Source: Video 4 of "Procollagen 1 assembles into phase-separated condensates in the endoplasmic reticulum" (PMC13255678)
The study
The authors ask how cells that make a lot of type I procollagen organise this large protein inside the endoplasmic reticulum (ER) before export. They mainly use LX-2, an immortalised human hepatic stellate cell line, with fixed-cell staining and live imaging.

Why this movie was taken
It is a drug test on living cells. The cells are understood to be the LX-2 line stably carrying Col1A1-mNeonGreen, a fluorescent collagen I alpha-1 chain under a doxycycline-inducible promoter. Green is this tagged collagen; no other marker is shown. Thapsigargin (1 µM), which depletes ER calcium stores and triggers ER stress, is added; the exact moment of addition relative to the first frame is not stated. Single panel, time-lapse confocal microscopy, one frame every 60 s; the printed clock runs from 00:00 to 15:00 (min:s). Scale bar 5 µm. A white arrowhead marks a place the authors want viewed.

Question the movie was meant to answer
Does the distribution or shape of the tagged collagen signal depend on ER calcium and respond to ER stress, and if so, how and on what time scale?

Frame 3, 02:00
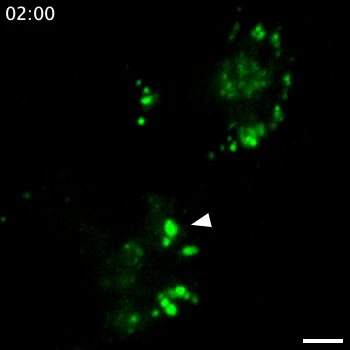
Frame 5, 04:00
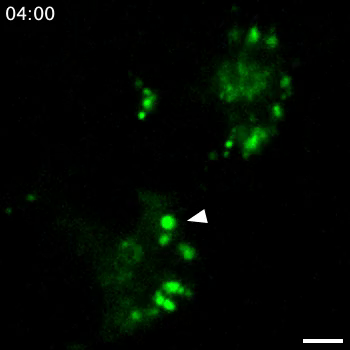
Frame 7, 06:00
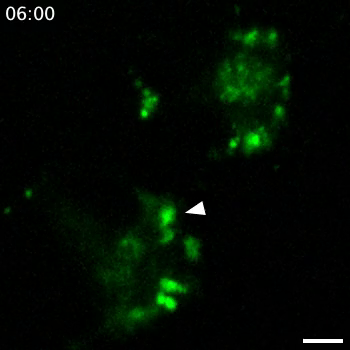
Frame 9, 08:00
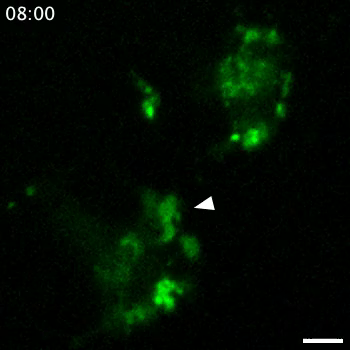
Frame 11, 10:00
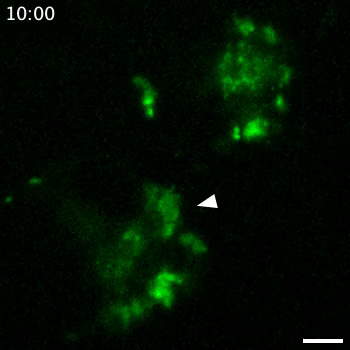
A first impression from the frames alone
The arrowhead pool seems to disperse into a compartment that was already there. Seen: a faint triangular Col1A1-mNeonGreen area lies against the pool by 02:00 and is clear at 04:00-07:00, while the pool still has a bright core. When the core is lost at 07:00-08:00, this area becomes one side of the broad patch and then the lasting prong of the fork, now closer in brightness to the former core. Inference: the dense pool may have been one domain of an existing ER sheet, with procollagen equalising through continuous lumen once cohesion fails. The final shape would then be set by the membrane rather than by the collagen. The notes report a forked patch but do not trace it to this earlier area. Global brightening explains part of the rise, though not the loss of contrast between core and triangle.

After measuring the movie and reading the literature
Dissolving collagen droplet spreads into faint surroundings
In one of one measured droplet-and-faint-area pairs in a drug-treated cell, a loosening collagen droplet spread mainly toward a faint collagen-containing area already beside it, but it did not even out, and whether the two share one compartment is untested.

The claim that pool and triangle share one ER lumen is untested: the movie has no ER marker, no bleaching, no depth information and no second drugged example. What follows rests on 1 pool in 1 cell.

The faint triangle is real. It sits up-left of the pool while the core is bright and moves with the cell. The paper's Fig. 2I shows it in the '0 min' panel, which resembles movie 04:00. Its apparent arrival between 00:00 and 02:00 is not biological evidence, because early faint signal is clipped to black and both cells brighten 3.3-3.5-fold along with empty background.

From 06:00 to 09:00 the core falls from 222 to 121 and triangle/core rises from 0.16 to 0.46. Against haze in the same cell, the pool-side triangle nearly doubles and the base more than doubles, while the tip regains only its 02:00 value. After subtracting a rescaled earlier image, the excess at f11-13 is larger on the triangle side than on the dark side out to 22 px, about 2.7 µm. The finding's own refuting result, no normalised rise as the core falls, was not met.

Several measurements go against the stronger reading. Brightness stays near half of the core. The upper-right arm comes late, from an almost dark place. Ring-aligned, triangle and dark side barely differ at 9-12 px in f9-10, and not beyond 12 px in f14-16. At higher thresholds a radially grown core fits as well or better, and does so slightly at f9 even at the lower threshold. Earlier haze predicts gain weakly. The neighbouring pool spreads to about 2.5 times its area with no faint area visible beforehand, so such an area was seen at 1 of 2 dispersing pools.

The simplest account, at about 50%, is preferential spread into an adjoining collagen-positive compartment, plus unfolding and membrane movement. Unfolding of a cohesive pool over a separate sheet remains a serious rival, about 30%.

The paper reports dispersal and counts condensates, but the passages read do not follow where signal goes. Nearest published is dispersal of calcium-dependent PDIA6 condensates in the ER; exchange between ER condensates and network is also known. What is left as new is one traced collagen pool whose spread looks directional and incomplete. Shape set by membrane, continuous lumen and drug causation are inference. A luminal marker with bleaching of the triangle would decide it.

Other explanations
1) Pool unfolds as a cohesive body over, or at another depth from, a separate faint sheet (about 30%). For: steep gradient near the core; tip gains little; half-maximum patch area 235 px (f7) to 1194 px (f16); radial fit equal or better at f9 and at high thresholds; pool 2. Figures are z-projections unless stated and this movie's state is not given. Against: excess on the triangle side at f11-13 out to 22 px.
2) Display change, gain or focus explains the triangle's rise (about 12%). For: 3.3-3.5x brightening of both cells and rising background. Against: pool-side rise exceeds haze matched in the same cell, and core falls while haze rises.
3) Membrane remodelling sets the outline (about 8% alone, likely contributory). For: late prong from a nearly dark place. Against: left side outlined earlier.

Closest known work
Nearest, PMC12431857 (opened): PDIA6 condensates disperse on ER stress; Akita proinsulin makes PDIA6 homogeneous through the entire ER lumen; thapsigargin dissolves condensates within 1 h, linked to luminal calcium. Same: calcium-linked ER condensate dispersing. Differs: chaperone in HeLa, and no tracing of one pool into a neighbouring area in passages read. Left as new: one traced collagen pool, with directional, incomplete spread.
PMC8486381 (opened): Akita puncta exchange with ER network; tubules limit condensate size; collagen puncta recover less (about 60% v 90% for network). Same: dense and dilute pools in one ER. Differs: no calcium-triggered dispersal found in passages read.
PMC13255678 (opened): source paper.
PMC4316587 (opened): calcium depletion slows PDI diffusion (title); a possible reason for incomplete mixing, untested for collagen.
PMC12599291 (not opened; abstract): phase-separating cargoes in ER lumen.

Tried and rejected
Phase-correlation drift on the lower mass stalled near -7.7 px; replaced by template landmarks. Fixed upper-cell haze as reference drifts with cell movement; replaced by tracked lower-cell haze. Sector analysis: favoured sector changes with alignment. Outline overlap alone: falling core lowers the threshold, so it is partly circular. Full equalisation, a wholly pre-set fork and a requirement for a visible earlier area were rejected.

